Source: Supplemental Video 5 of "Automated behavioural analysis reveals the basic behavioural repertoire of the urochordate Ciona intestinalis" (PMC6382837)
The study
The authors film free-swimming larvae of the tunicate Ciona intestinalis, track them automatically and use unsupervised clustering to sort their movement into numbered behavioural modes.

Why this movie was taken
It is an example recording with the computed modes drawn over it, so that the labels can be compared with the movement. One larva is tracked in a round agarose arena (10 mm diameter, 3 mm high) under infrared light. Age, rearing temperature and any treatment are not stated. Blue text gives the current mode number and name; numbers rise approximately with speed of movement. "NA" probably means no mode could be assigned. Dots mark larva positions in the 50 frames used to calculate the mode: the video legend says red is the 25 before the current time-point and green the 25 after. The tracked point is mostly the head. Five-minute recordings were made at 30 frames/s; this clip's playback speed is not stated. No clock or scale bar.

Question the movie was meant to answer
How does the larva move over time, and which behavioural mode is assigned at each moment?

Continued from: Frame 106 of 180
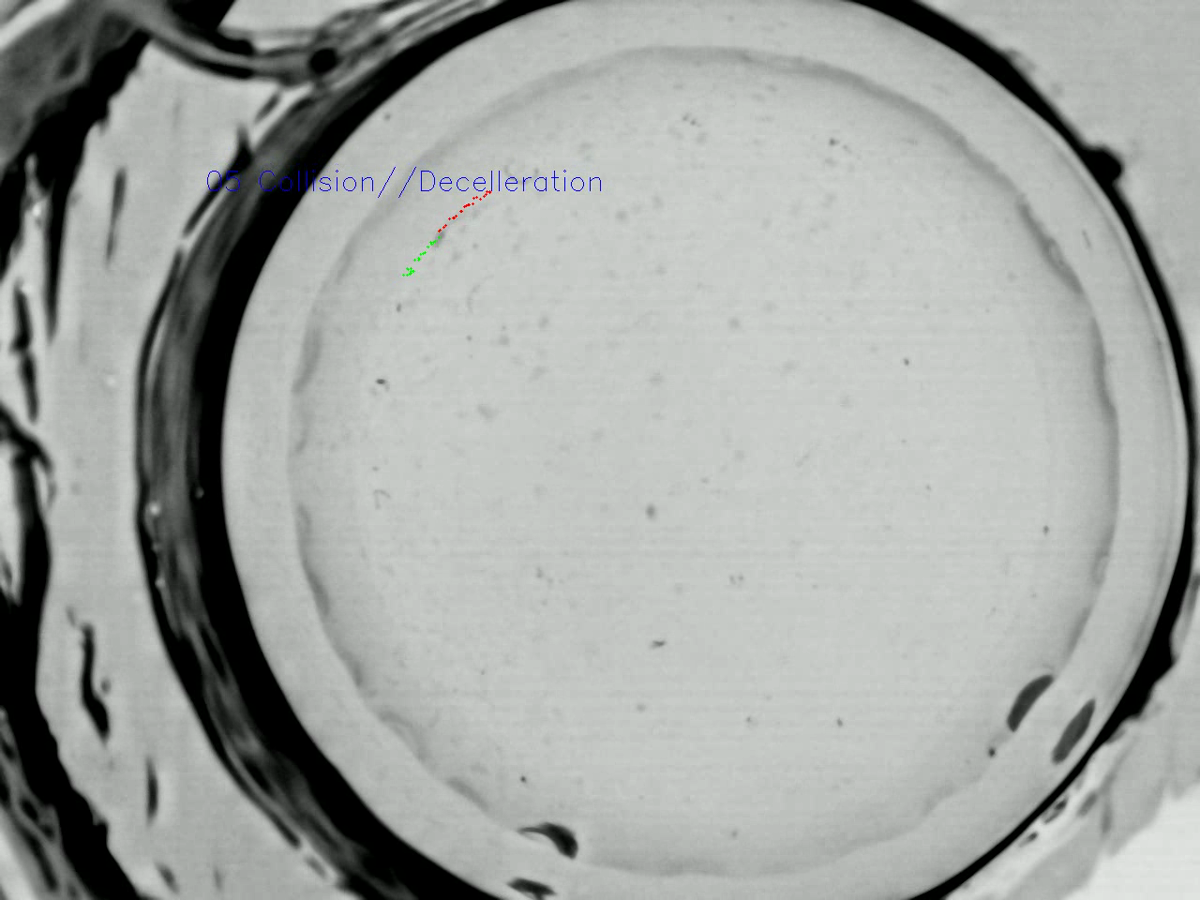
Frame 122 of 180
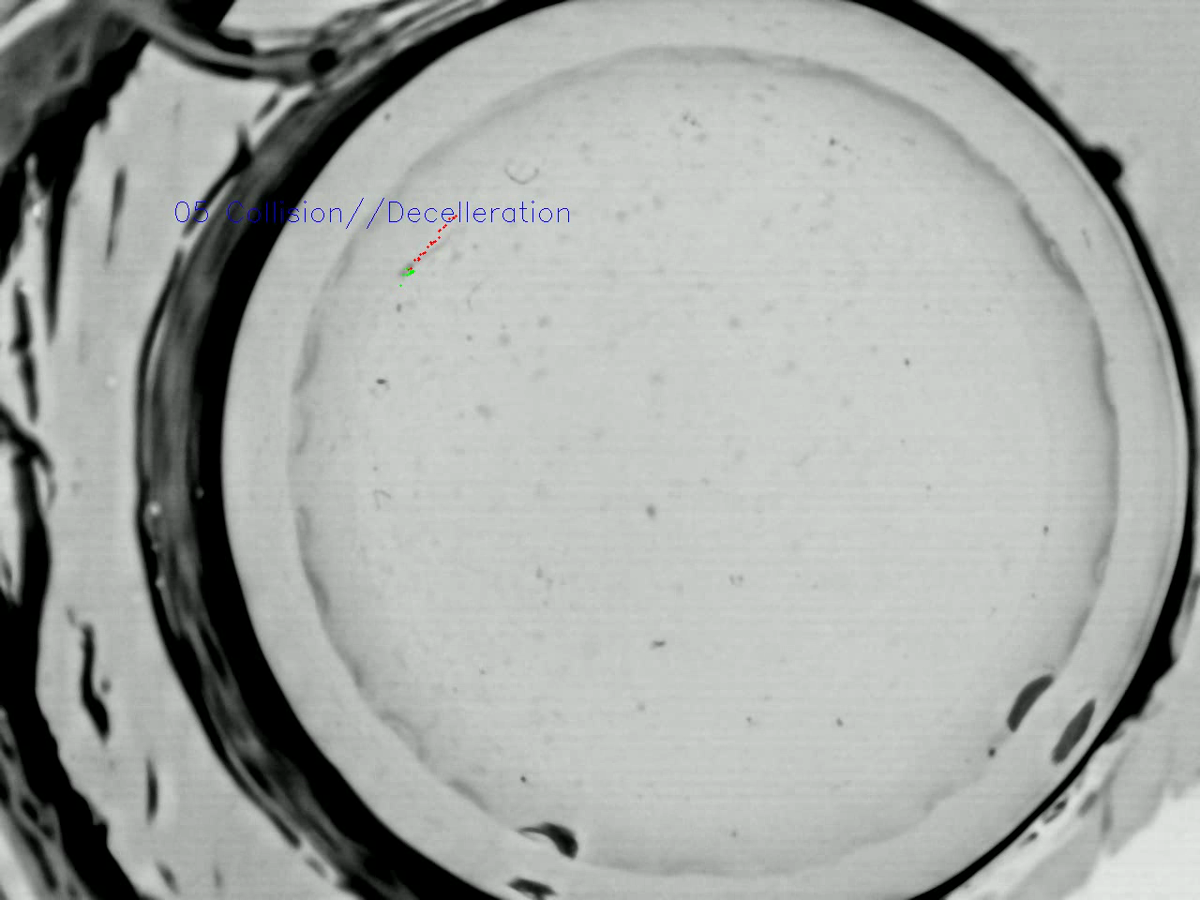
The larva swims at nearly full pace right up to the stopping place its track forecast. It covers about 0.55 mm in 16 frames, still about 1 mm/s, and stays about 0.7 mm inside the wall. Its tail keeps bending to both sides to the end of the interval, bulging toward the arena centre, then the wall, then the centre again every two or three frames, so both muscle bands are still being driven and the bout shows no clear winding down of its strokes. The past dots run on to the stopping point with no clear tightening, while nearly all the upcoming positions that are plotted pack within about 0.15 mm of the trunk. Such a sharp end would suit a body that hardly coasts, with thrust ending when the motor ganglion falls silent, but the tail has not gone quiet yet. A larva beating in place or touching the floor or water surface would leave the same cluster.

No side-wall contact is visible, so the "Collision//Deceleration" label fits its deceleration half better. One later dot lies about 0.2 mm beyond the cluster, hinting at a head flick or a small move after the pause begins.

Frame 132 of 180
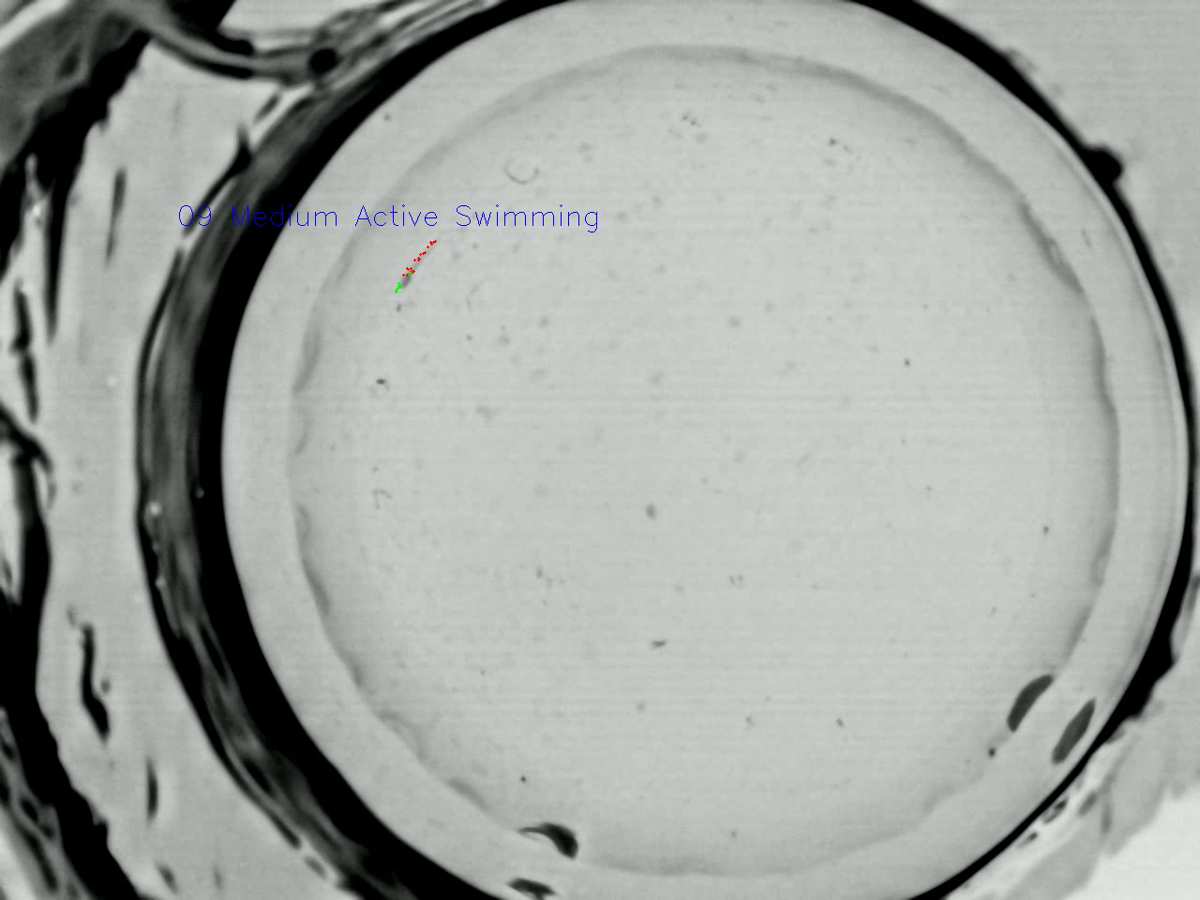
The larva has stopped travelling because its tail has stopped beating. One last bend toward the wall is visible just after the interval begins; the tail then straightens and settles into a single shallow bow that hardly changes, with no further reversal. After a run at about 1 mm/s, the trunk stays within roughly a tenth of a millimetre for the rest of the interval. The likeliest reading is that the motor ganglion has ended its rhythmic drive, and that drag halted the body almost at once. The remaining bow could be weak tone in one muscle band or the relaxed shape of the tail seen at a tilt.

The body is not perfectly still. The trunk becomes a shorter, darker spot, then lengthens at the end as its front shifts about 0.1 mm forward. Because the tail makes no stroke meanwhile, the trunk is probably tipping or rolling in depth and then levelling, which moves the tracked point with little thrust.

The lone later dot noted earlier now has others packed around it, so it marked a small shift to a new resting place rather than a true restart. Nearly all plotted upcoming positions stay there, predicting little travel. "Medium Active Swimming" therefore probably reflects the fast approach still in the past track.

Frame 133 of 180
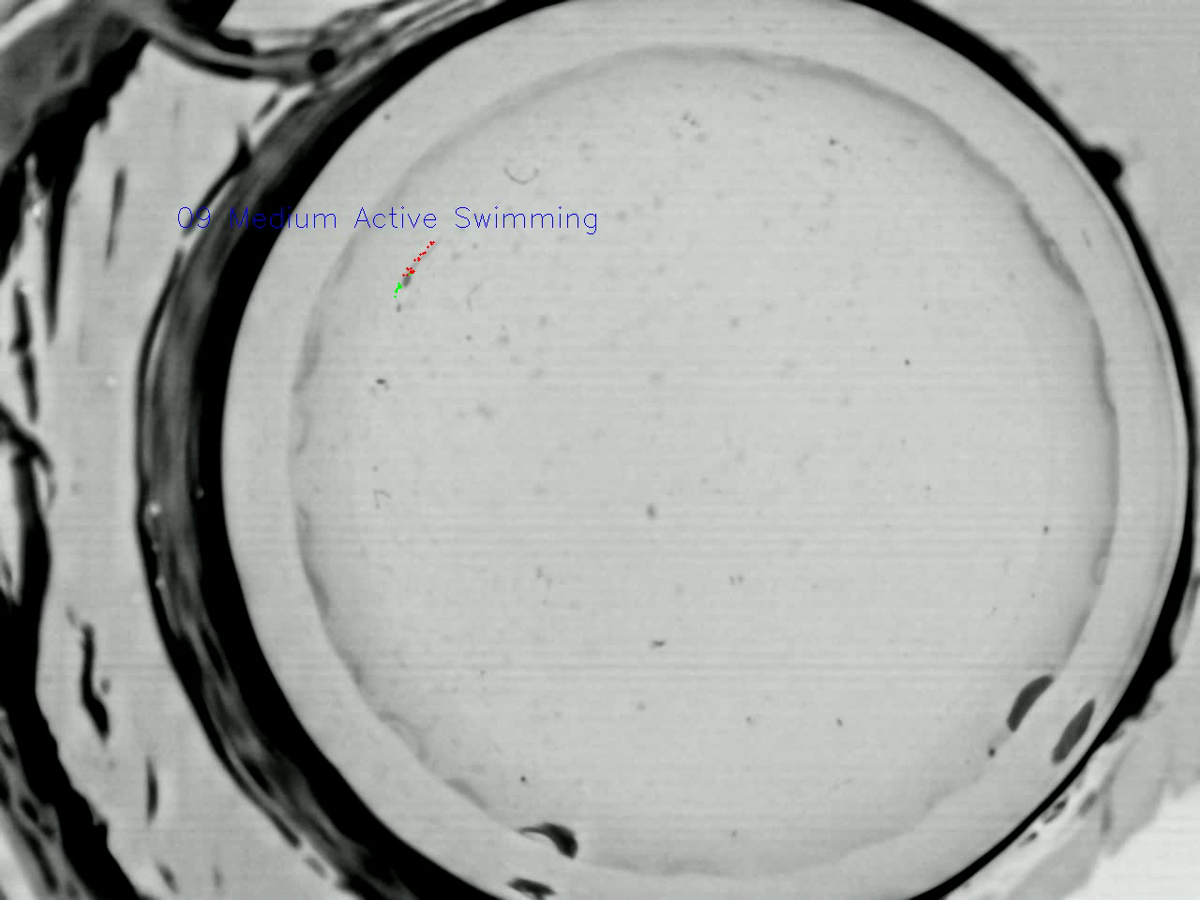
The larva is still paused: its trunk keeps the same place over this single frame, and its tail trails behind as a nearly straight line, with the shallow bow of the preceding frames easing slightly. At 30 frames/s this is only about 33 ms, but it continues a run of frames without a single tail stroke. The simplest reading is that the swimming drive from the motor ganglion remains off and both muscle bands are relaxing. Resting on the floor or against the water surface could also help hold it in place.

The one new clue lies ahead. The newest upcoming position sits slightly beyond the cluster, by less than a tenth of a millimetre along the old heading. It could mark a small forward nudge, slow drift or tracking jitter, so it is not yet evidence of a restart. "Medium Active Swimming" persists, probably because the track before the stop still contains fast travel, so it does not describe what the muscles are doing now.

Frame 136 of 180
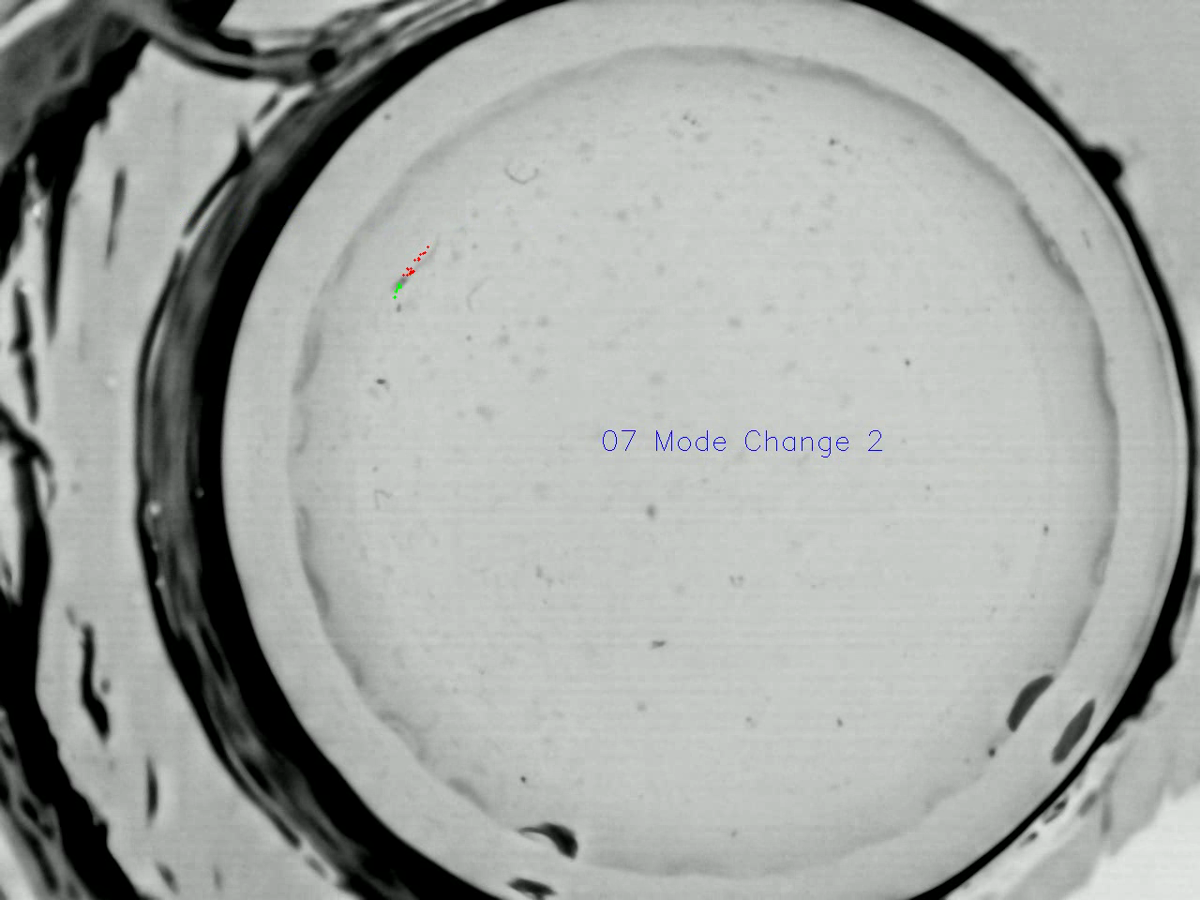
The larva creeps forward by less than 0.1 mm along its old heading, then stays within its resting patch, so this is a nudge rather than a restarted swimming bout. Its tail now shows as a faint, nearly straight line trailing back along the path it swam. That posture fits quiet muscle bands on both sides, with the springy notochord probably holding the tail straight, although a snapshot midway through a weak beat could look the same. One brief low-force contraction, a slow drift or a slight levelling of the trunk in depth could each account for the small advance.

The upcoming positions still bunch just ahead, and their far end hardly extends. The newest dot I noted earlier therefore leads to no run in the next 25 frames. The label drops to "Mode Change 2" only at the end, without any abrupt change in the body. The fast approach is shrinking within the past track, so the classifier is probably registering a transition that the larva made earlier.

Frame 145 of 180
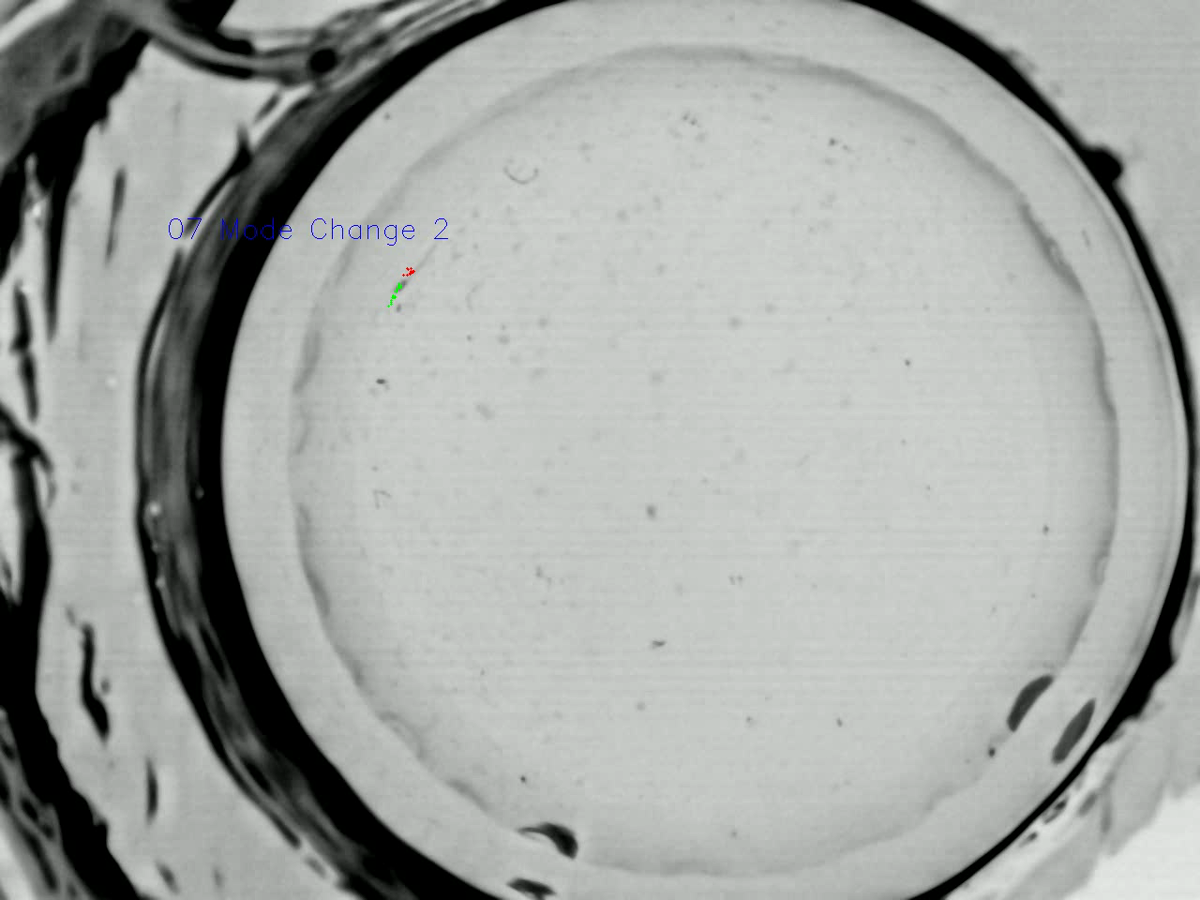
The larva stays paused for nine more frames (about 0.3 s), with its trunk moving no more than a few hundredths of a millimetre. Its tail is still visible as a straight, thin line behind the trunk in every view. A weak beat caught in mid-stroke could explain one straight posture, but hardly a whole series, so the tail muscles on both sides are probably near rest and the springy notochord is holding the tail out. The pause has now lasted more than half a second, so the motor ganglion is probably between swimming bouts rather than skipping a stroke.

The upcoming positions now form a row about 0.25 mm long, bent slightly to follow the wall's curve. They forecast slow forward movement, well under the earlier 1 mm/s; weak tail beats or drift could cause it.

"Mode Change 2" persists although nearly all the fast approach has left the past track. My earlier explanation, that the label registered that approach, is therefore incomplete; the upcoming creep may now contribute.

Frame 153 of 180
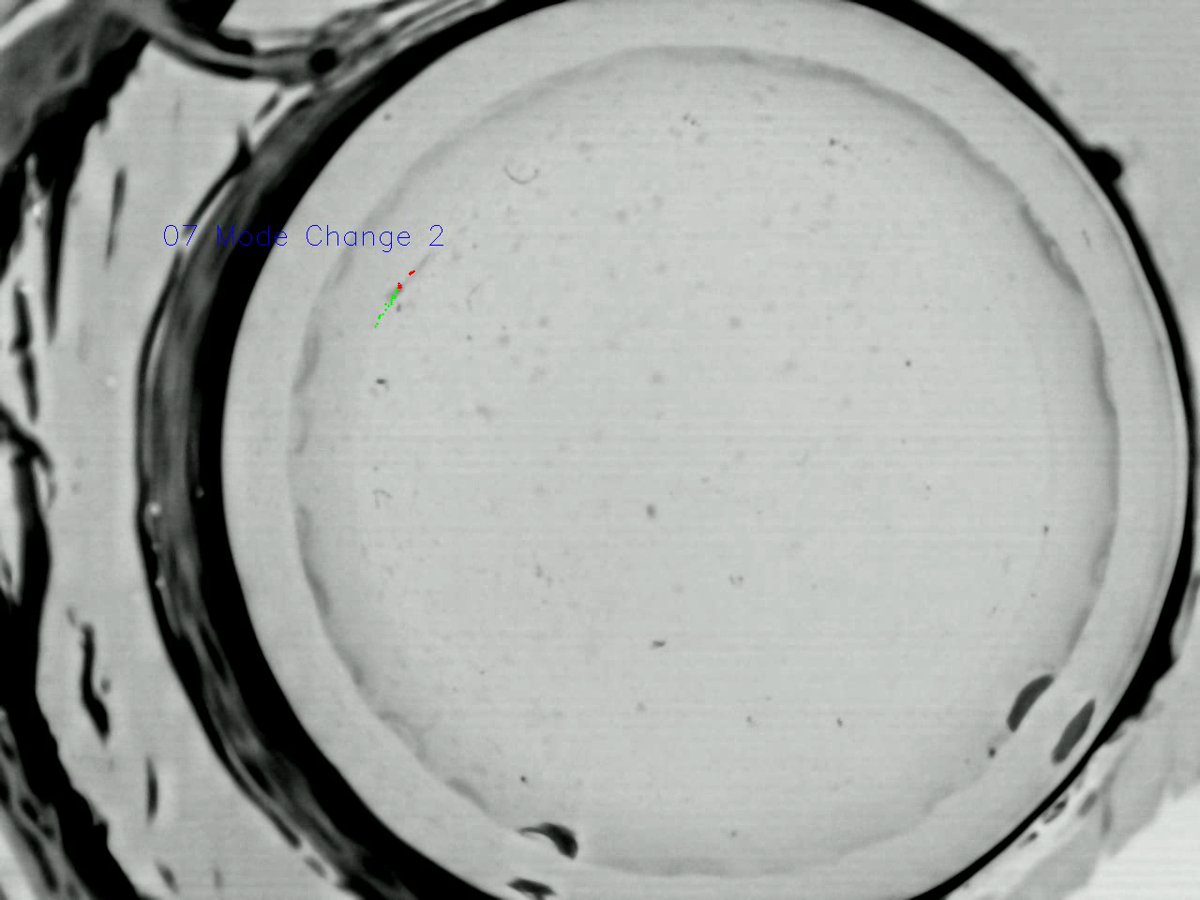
The larva's tail muscles wake up in this interval, ending the pause. After staying straight for the first few frames, the tail bows smoothly over about four frames, its bulge toward the arena centre and its tip curling toward the wall, then straightens within one or two frames. The muscle band on the wall-facing side has probably contracted and relaxed once. The front of the trunk tilts toward the wall as the bend deepens and then realigns, as expected from recoil, and it ends about 0.1 mm ahead of where it rested. The bend builds far more slowly than the reversals of the swimming bout, and no bend to the other side follows, so this looks like a single weak, one-sided flick rather than alternating swimming. The motor ganglion has probably begun to drive one side before the paired rhythm starts.

The upcoming track has nearly doubled, to about 0.5 mm, in an almost straight line. Its far end advances at roughly 1 mm/s, which forecasts a return to the earlier swimming pace within a second. That revises my forecast of only slow movement.

The label flips briefly to "Slow Active Swimming" while the tail is only starting to bend, then returns to "Mode Change 2". The classifier is probably weighing a quiet past against a faster future, rather than registering two motor switches.

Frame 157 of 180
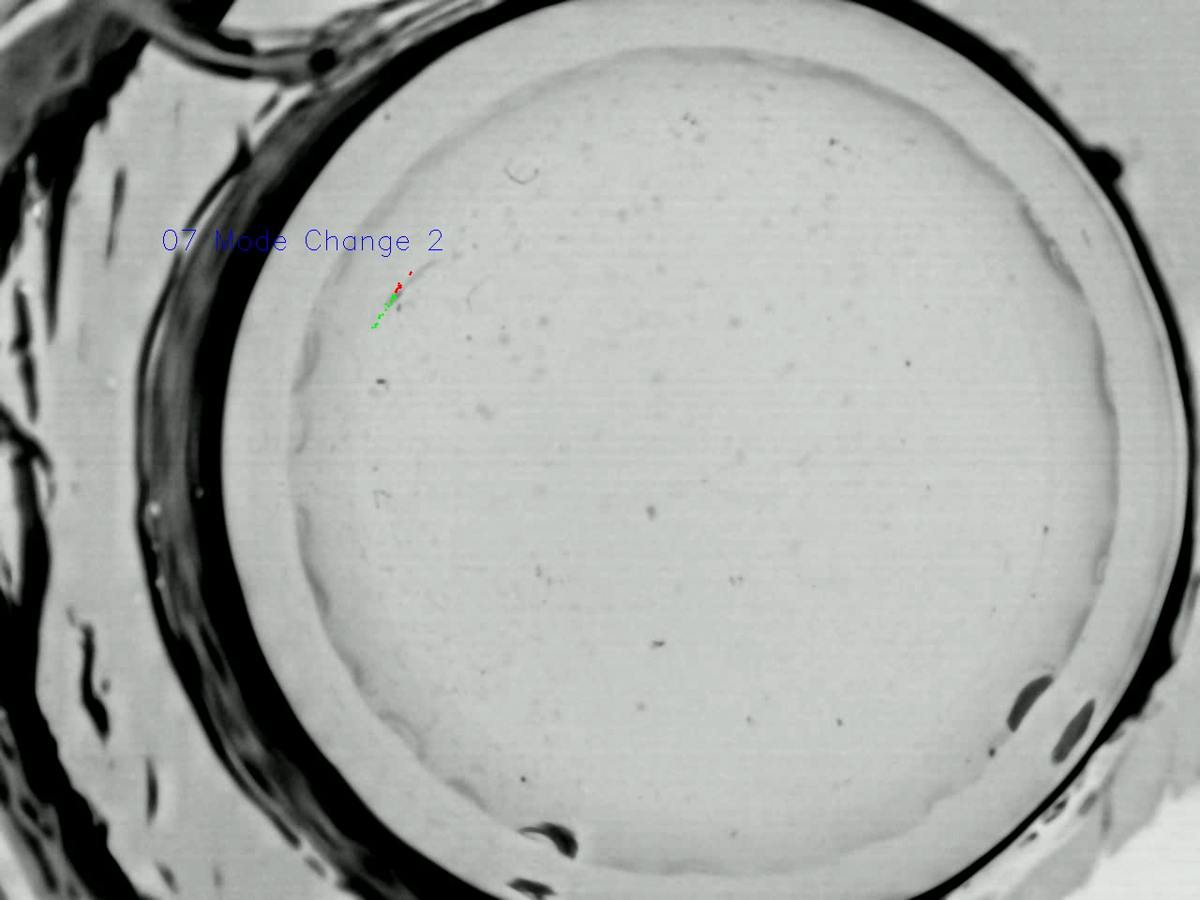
The larva makes a second, stronger tail flick to the same side as the first. From its straightened line, the tail snaps into a deep hook within one frame, bulging toward the arena centre with its tip curled toward the wall. It holds the hook for about two frames, then opens and trails almost straight again, bowed only slightly the other way. The muscle band on the wall-facing side probably shortened again and then relaxed, perhaps as the notochord's stiffness and weak activity in the opposite band straightened the tail.

During the bend, the trunk swings roughly 35 degrees toward the wall and hardly advances, as expected from recoil. It moves forward as the tail straightens, for a net gain of only about 0.05 mm. Two flicks to one side without a matching opposite stroke suggest that this bout starts one-sided. In other work, activating one motor neuron of the MN2 pair contracts only the muscle on its own side (PMC9880257), and blocking crossed glycinergic inhibition replaces alternation with runs of strokes on one side (PMC2822779), so alternation is a separate feature that need not be present from the first stroke.

"Mode Change 2" persists, fitting movement between rest and swimming. The far end of the upcoming track has stopped advancing, but the number of plotted positions is also falling, so this is not evidence of a coming halt.

